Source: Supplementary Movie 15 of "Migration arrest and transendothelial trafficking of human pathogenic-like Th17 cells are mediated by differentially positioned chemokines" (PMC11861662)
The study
The authors sort subgroups of human blood CD4+ T cells by their chemokine receptors (CCR6, CCR2), perfuse them over cultured human endothelial cells in flow chambers, and test which receptors matter for the T cells' interactions with the endothelium.

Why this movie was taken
It is the drug-treated member of a pair; Movie 14 is the untreated control. A confluent monolayer of human umbilical vein endothelial cells (HUVECs), activated with TNF-α for 18–20 h, lines the chamber. CCR6+(high)CCR2+ CD4+ T cells from a healthy donor, pre-incubated for 30 min with the CCR2 antagonist BMS22 (2 µM, kept in the medium), are perfused over it at 37 °C. Single panel, greyscale DIC, 20× objective, no fluorescent marker. Protocol: shear stress 0.75 dyne/cm² for 4 min, then 3 dyne/cm² for 16 min. The printed clock runs from 0 to about 21 min; the 99 frames average about 13 s apart. Flow direction is not stated. Scale bar 50 µm.

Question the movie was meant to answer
How do these T cells behave on the activated endothelial monolayer under flow when CCR2 is blocked?

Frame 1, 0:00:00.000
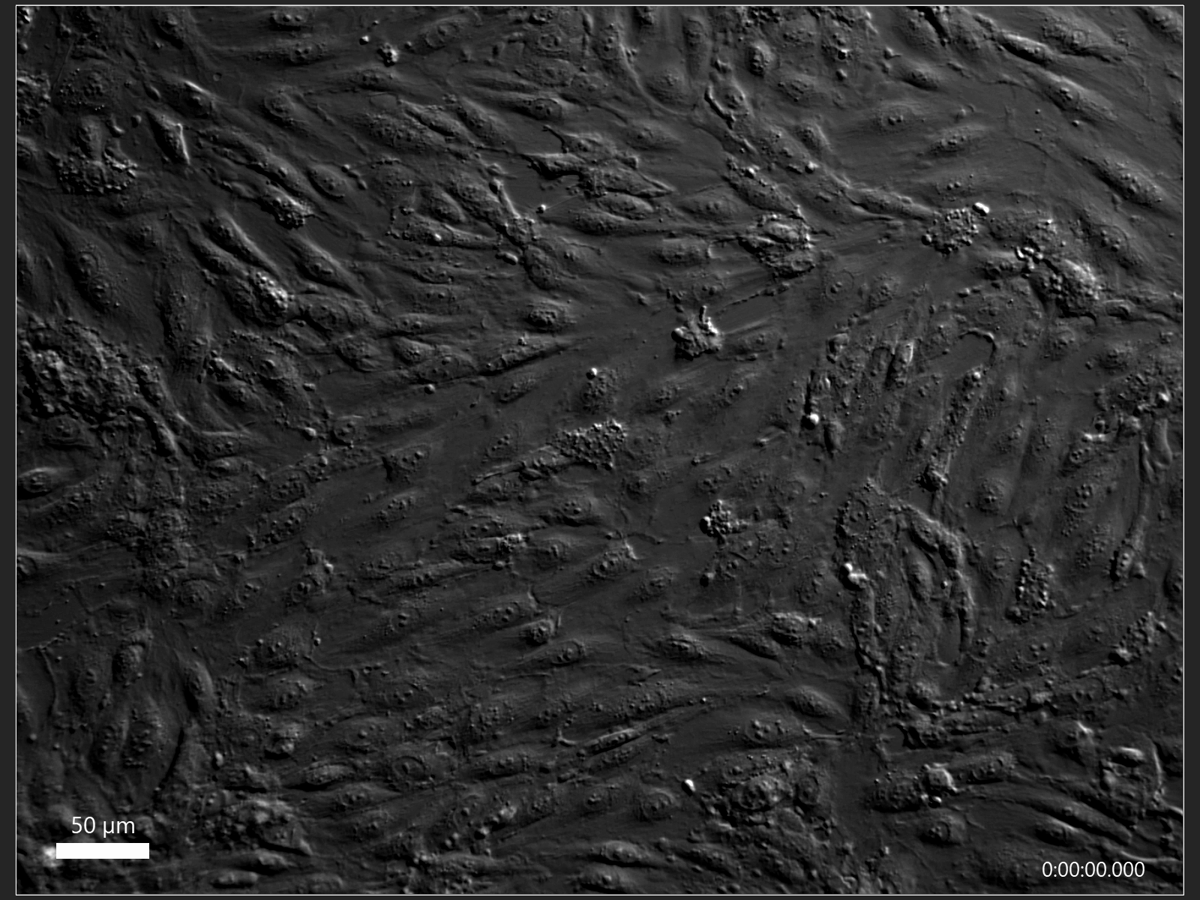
The endothelial cells form the vessel-wall side of this model: a confluent HUVEC sheet, visible in DIC as spread, elongated cells with oval nuclei and nucleoli. Their long axes run in different directions in different patches, so the sheet has not aligned to a single flow. After 18-20 h of TNF-α, such cells are known to display E-selectin, VCAM-1 and ICAM-1 and to make chemokines, including CCL2 (the CCR2 ligand) and CCL20 (the CCR6 ligand).

In the usual cascade, a T cell tethers and rolls on selectins or VCAM-1, and chemokine signals then activate its integrins so that it arrests. It flattens, crawls and may squeeze through the endothelium. Here BMS22 blocks CCR2 while CCR6 remains available, so the movie tests which of these steps the T cells still complete without CCR2, first at low shear for capture and then at higher shear.

At time zero I see no convincing population of adherent T cells. A few small, bright, rounded bodies are near lymphocyte size, but one frame cannot distinguish early arrivals from debris. The granular, blebbed clusters on the sheet are probably dying or detaching endothelial cells, and they must not be counted as T cells later.

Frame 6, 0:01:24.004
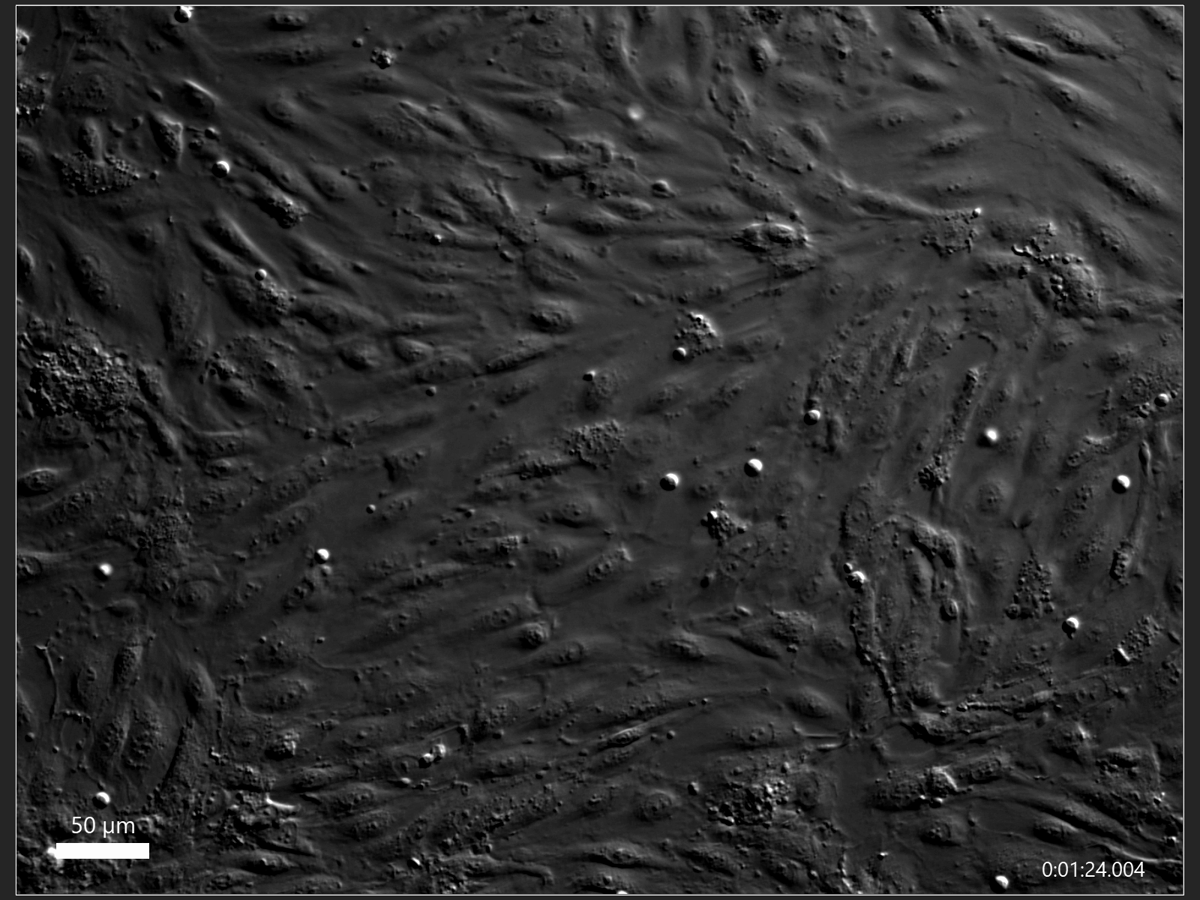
The T cells have begun to arrive, and the activated endothelium is capturing them. About a dozen new round bodies roughly 9 µm across, lymphocyte size, now sit on the sheet. Their contacts differ in stability. One cell, arriving by 17 s, holds the same position through 84 s, which fits firm arrest. Several others are present in one frame and gone in the next, as expected of brief tethers or cells passing near the wall. Another may be rolling across the sheet at about 1-3 µm/s, but with 17 s gaps I cannot be sure it is the same cell.

By protocol this is the low-shear capture phase, when E-selectin and VCAM-1 probably supply the tethers. The stationary cell suggests that some T cells can stop with CCR2 blocked, perhaps through CCR6 or α4 integrin-VCAM-1 binding. How efficiently they do so requires the control. The held cells remain round, with no clear spreading or crawling. The softer endothelial relief is a focus shift.

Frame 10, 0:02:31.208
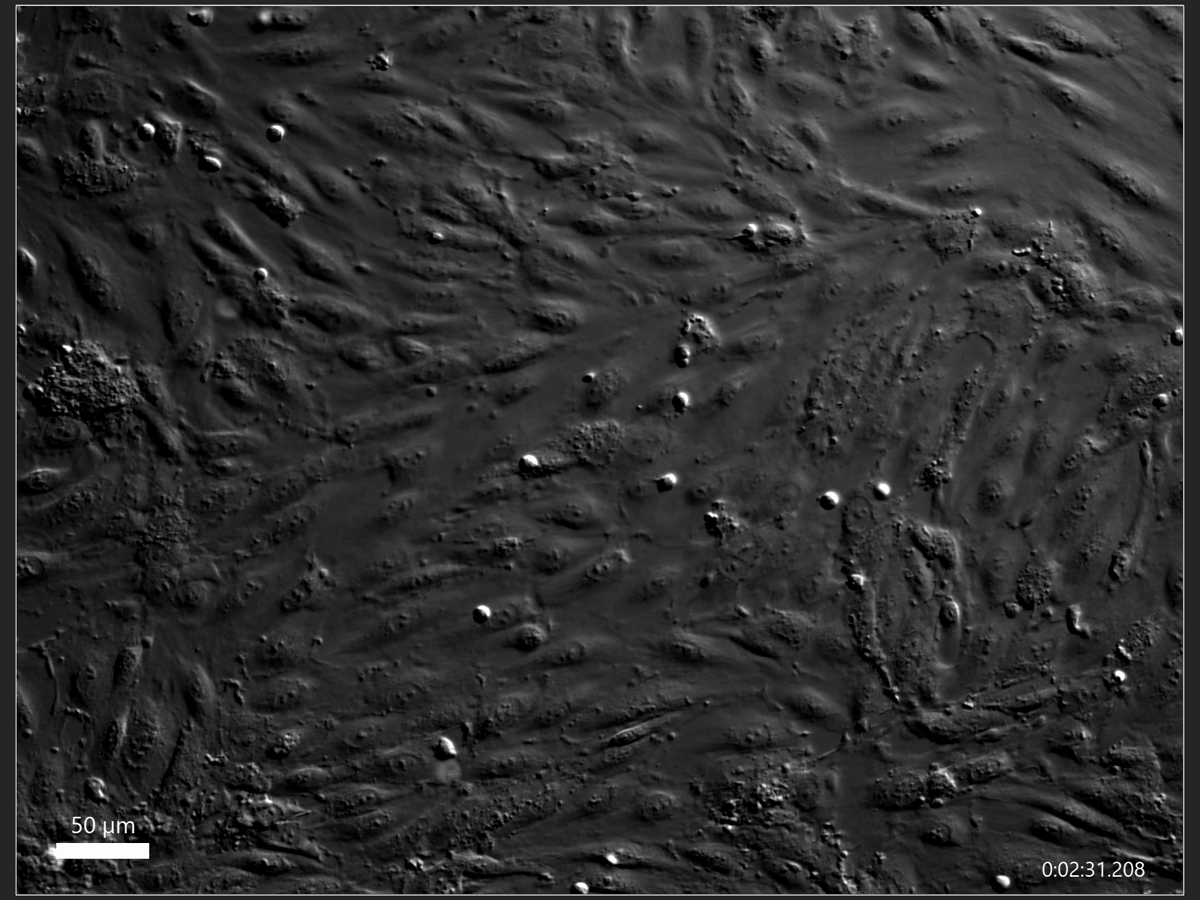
Under presumed low shear, the captured T cells are sorting into several that hold and many that move on. One cell in mid-monolayer has kept its place since at least 84 s. Two more hold from about 101 s and a fourth from about 118 s, all through 151 s. This strengthens the earlier hint that arrest can occur with CCR2 blocked. Integrin adhesion, perhaps α4β1 to VCAM-1 or LFA-1 to ICAM-1, probably holds them; CCR6 could supply the activating signal, but the movie cannot identify it.

Several other round cells present at 84 s have left. One apparent roller advances about 20 µm between successive frames, roughly 1.3 µm/s, which fits reversible bonds that break and re-form, although its identity is inferred across the gaps.

A couple of cells that appear to have stayed are now oval or irregular rather than round, possibly early spreading and polarization. I see no convincing crawling or transmigration.

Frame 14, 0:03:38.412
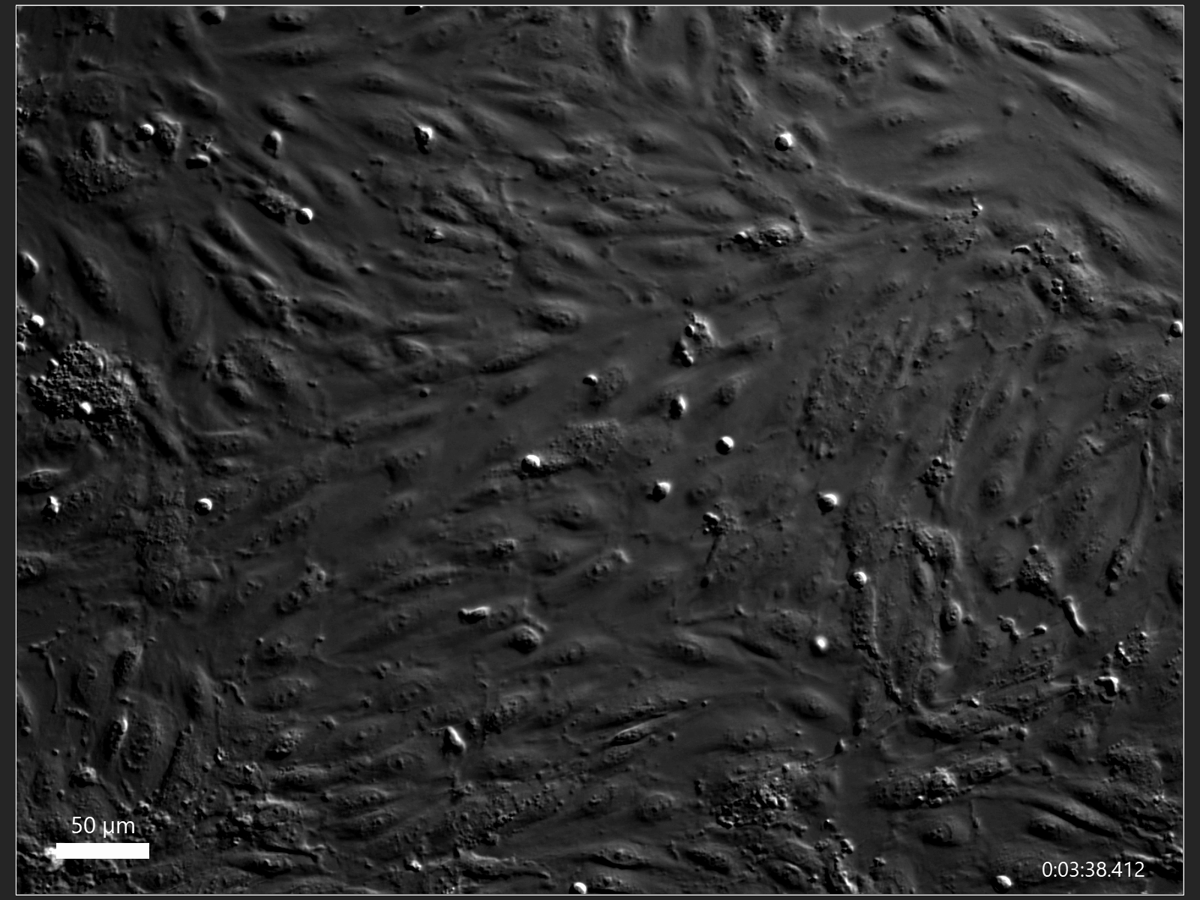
Several arrested T cells have moved past holding on and are remodelling their shape, so CCR2 blockade does not prevent post-arrest spreading here. A lower mid-monolayer cell that was round at 151 s is now elongated to about 16 µm. Another becomes irregular within about half a minute of first appearing at 185 s. This strengthens the earlier hint of polarization and probably reflects actin-driven protrusion as integrins bind VCAM-1 or ICAM-1; CCR6 may contribute, but this movie cannot assign it.

One central cell has shifted about 6 µm in 67 s, slow enough to be early crawling, though shape change or slippage could contribute.

The endothelium is changing too. Below a blebbed cluster in its right-hand part, the sheet is coming apart: between 151 and 185 s its edges pull back into bright lumps and leave a smooth patch, probably exposed substrate. Contraction or injury of the TNF-α-activated cells could cause this. A T cell that was round at 84 s has stretched into a rod along the margin.

Capture continues under presumed low shear: newcomers hold from 168 s and about 201 s, including one on a blebbed cluster, while some visitors vanish between frames. I see no convincing passage beneath the endothelium.

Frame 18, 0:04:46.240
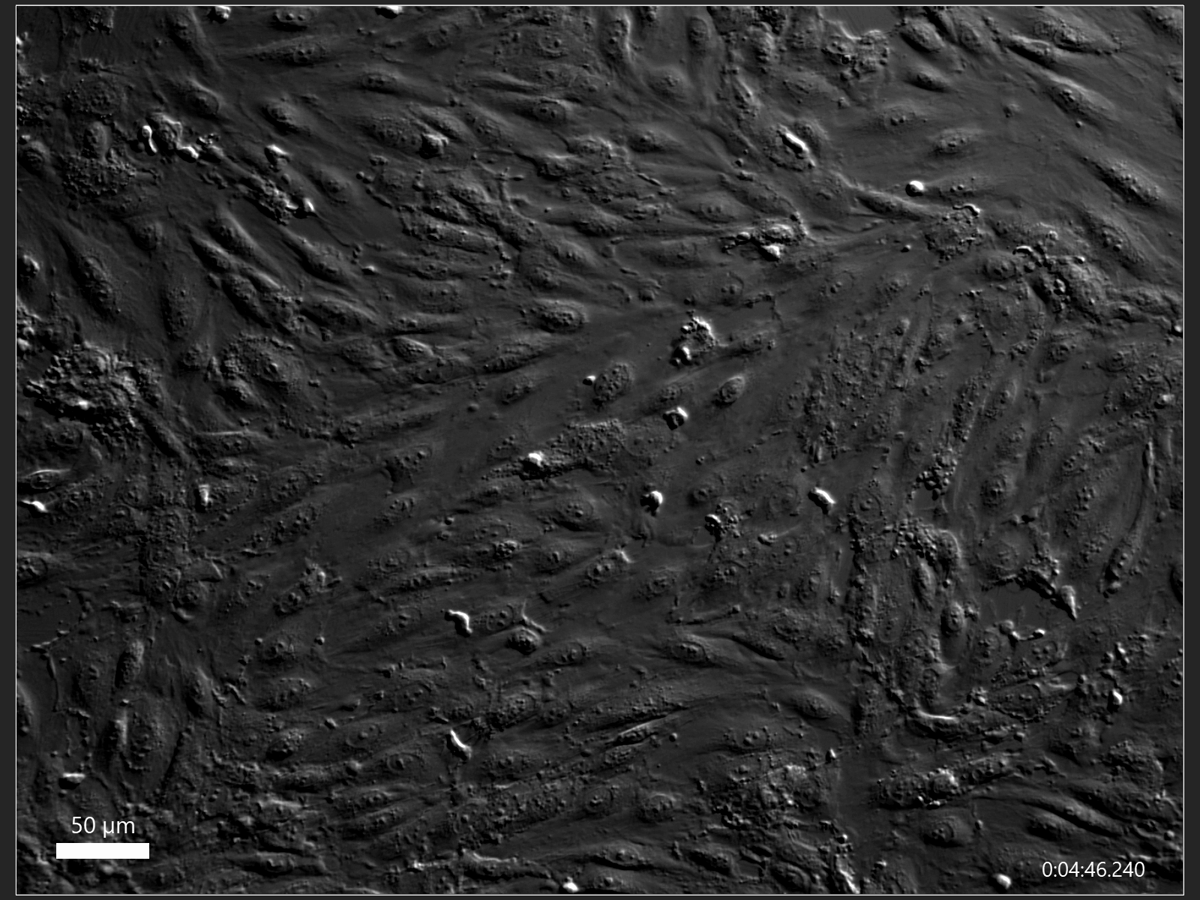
The system has apparently met the shear step, and it separates weakly held T cells from firmly attached ones. The protocol places the rise to 3 dyne/cm² at about 4 min. Between 235 and 252 s several round visitors disappear, including one that sat on the ridged endothelium in the lower right half, probably because drag outran their few bonds. Others had already left by 235 s, before the step.

The cells that stay mostly flatten or elongate. One near the top changes from round to an oblique rod, another becomes about 15 µm long, and a lower one bends into a hook and shifts roughly 8 µm. This supports early crawling, probably by actin protrusion on integrin contacts, with CCR2 blocked. A newcomer present by 235 s holds through the step while staying compact, and another near the upper right is first seen at 252 s and also stays, so arrest has not stopped at the step.

The gap in the right-hand endothelium is now roughly 50 µm long, with ragged margins. The rod-shaped T cell is still attached at its edge and shortens by 286 s, so it keeps its grip while the sheet retracts beside it. I see no convincing passage under the endothelium; the abrupt sharpening of focus at 252 s makes some cells look lower than they are.

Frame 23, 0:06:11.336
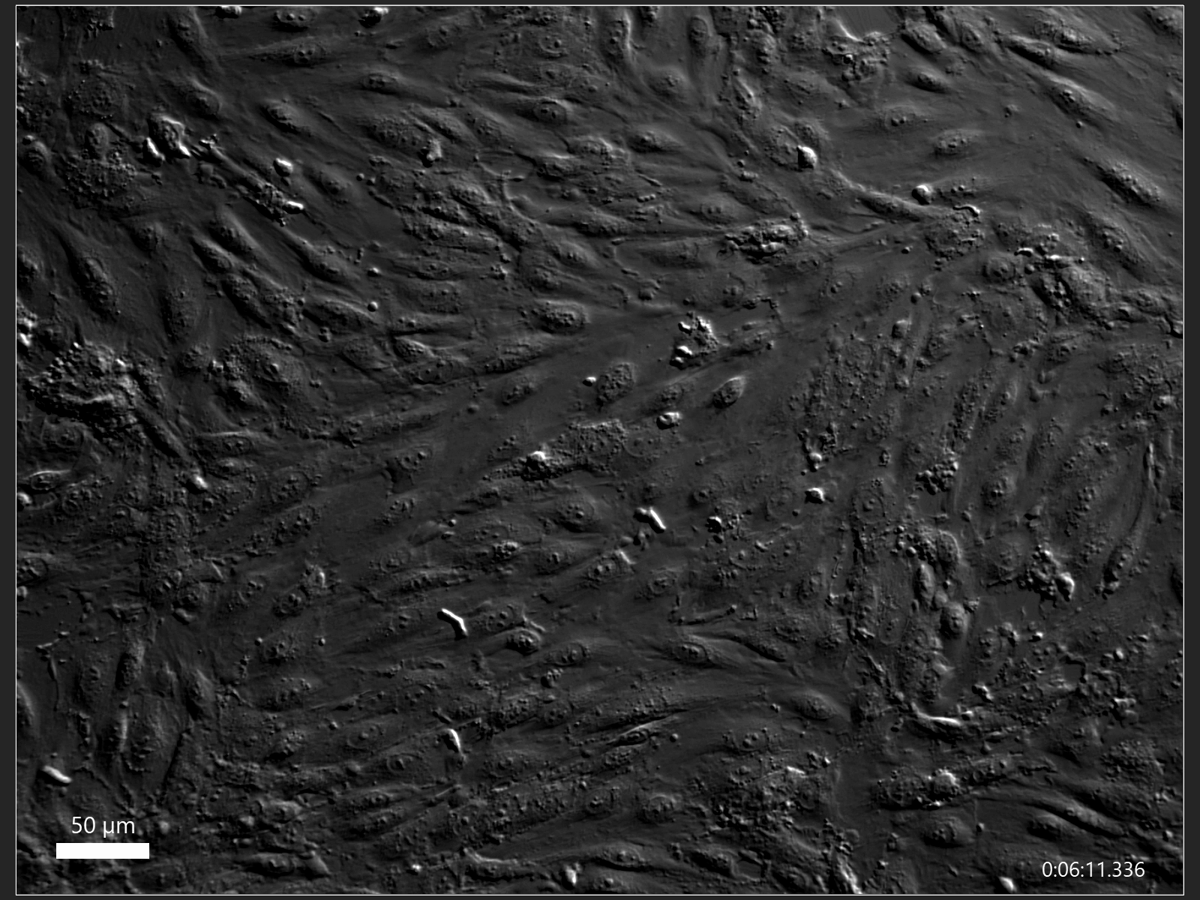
The attached T cells are now crawling and repeatedly changing shape under what should be 3 dyne/cm², so blocking CCR2 has not stopped these post-arrest steps. One mid-monolayer cell stretches from compact to a rod from about 337 s and shifts roughly 10 µm over the interval. A rod near the lower left moves about 9 µm in a different direction, and the oblique rod near the top shifts about 10 µm while rounding up. Because their directions differ, passive sliding with the flow is an unlikely explanation; actin-driven protrusion on integrin contacts fits better. The hook-shaped cell lengthens but gains little ground.

The first possible entries into the endothelium appear. A cell right of centre keeps a bright part but shows a faint, low lobe beside it from about 337-371 s, and one of the two upper-left cells has a smooth, low oval next to its bright remnant by 371 s. A body that loses its bright upper part while a flat part extends beside it is what a T cell slipping beneath the sheet would look like, though a thin lamella on top would look similar this early.

One T cell on a blebbed endothelial cluster is no longer distinct by 337 s, with no outline to show its fate. A dim dome rises in the right-hand endothelium, perhaps a bleb. The rod at the gap margin has crawled onto the adjacent blebbed cluster, and a second, small gap opens below the first by 371 s.

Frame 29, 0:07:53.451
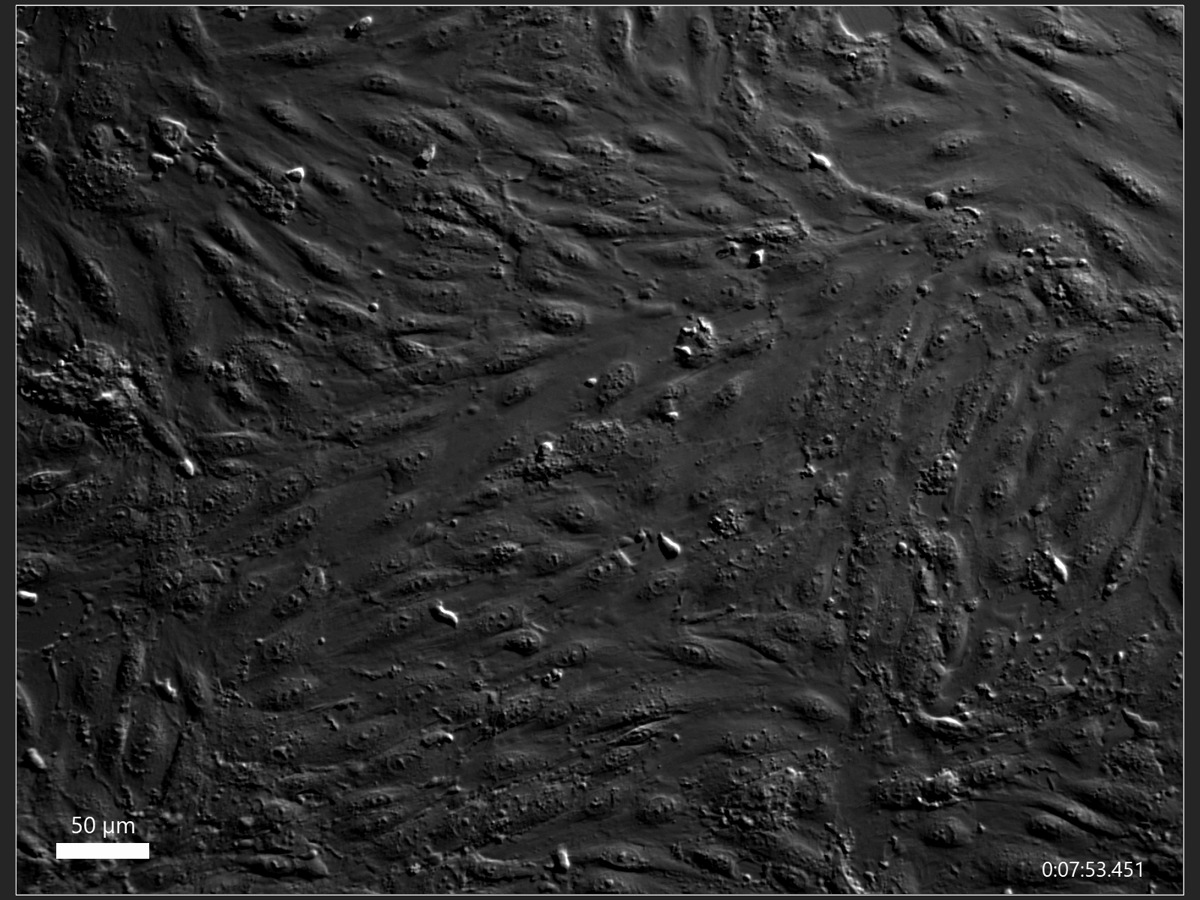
Several attached T cells now seem to be passing through the endothelium under what should be 3 dyne/cm², so CCR2 blockade has not abolished this step here. The clearest is right of centre: compact and bright at 371 s, reduced to a small bright remnant by 405 s, and from 422 s only a low, lobed outline at about the same spot. A mid-monolayer cell beside a granular endothelial cell, a central neighbour and a cell lower in the sheet go the same way between about 390 and 473 s, each losing most of its bright rim while a flat, lobed part spreads next to it. The hook-shaped cell keeps its rim throughout, so neither defocus nor complete detachment explains this. Spreading flat on top remains possible in DIC, but the stepwise shrinkage of the raised part fits diapedesis better. In a closely related assay, confocal imaging confirmed that T cells scored as transmigrated by DIC lay beneath the HUVECs (PMC5869018).

Other cells still crawl on the luminal side. The central rod travels about 17 µm (roughly 10 µm/min) and becomes teardrop-shaped, while the lower-left cell moves about 13 µm nearly the opposite way, and the hook-shaped cell bends into an S but gains only about 6 µm.

The endothelium answers its own damage: a thin, ruffled lamella advances across the right-hand gap, and the earlier dome subsides.

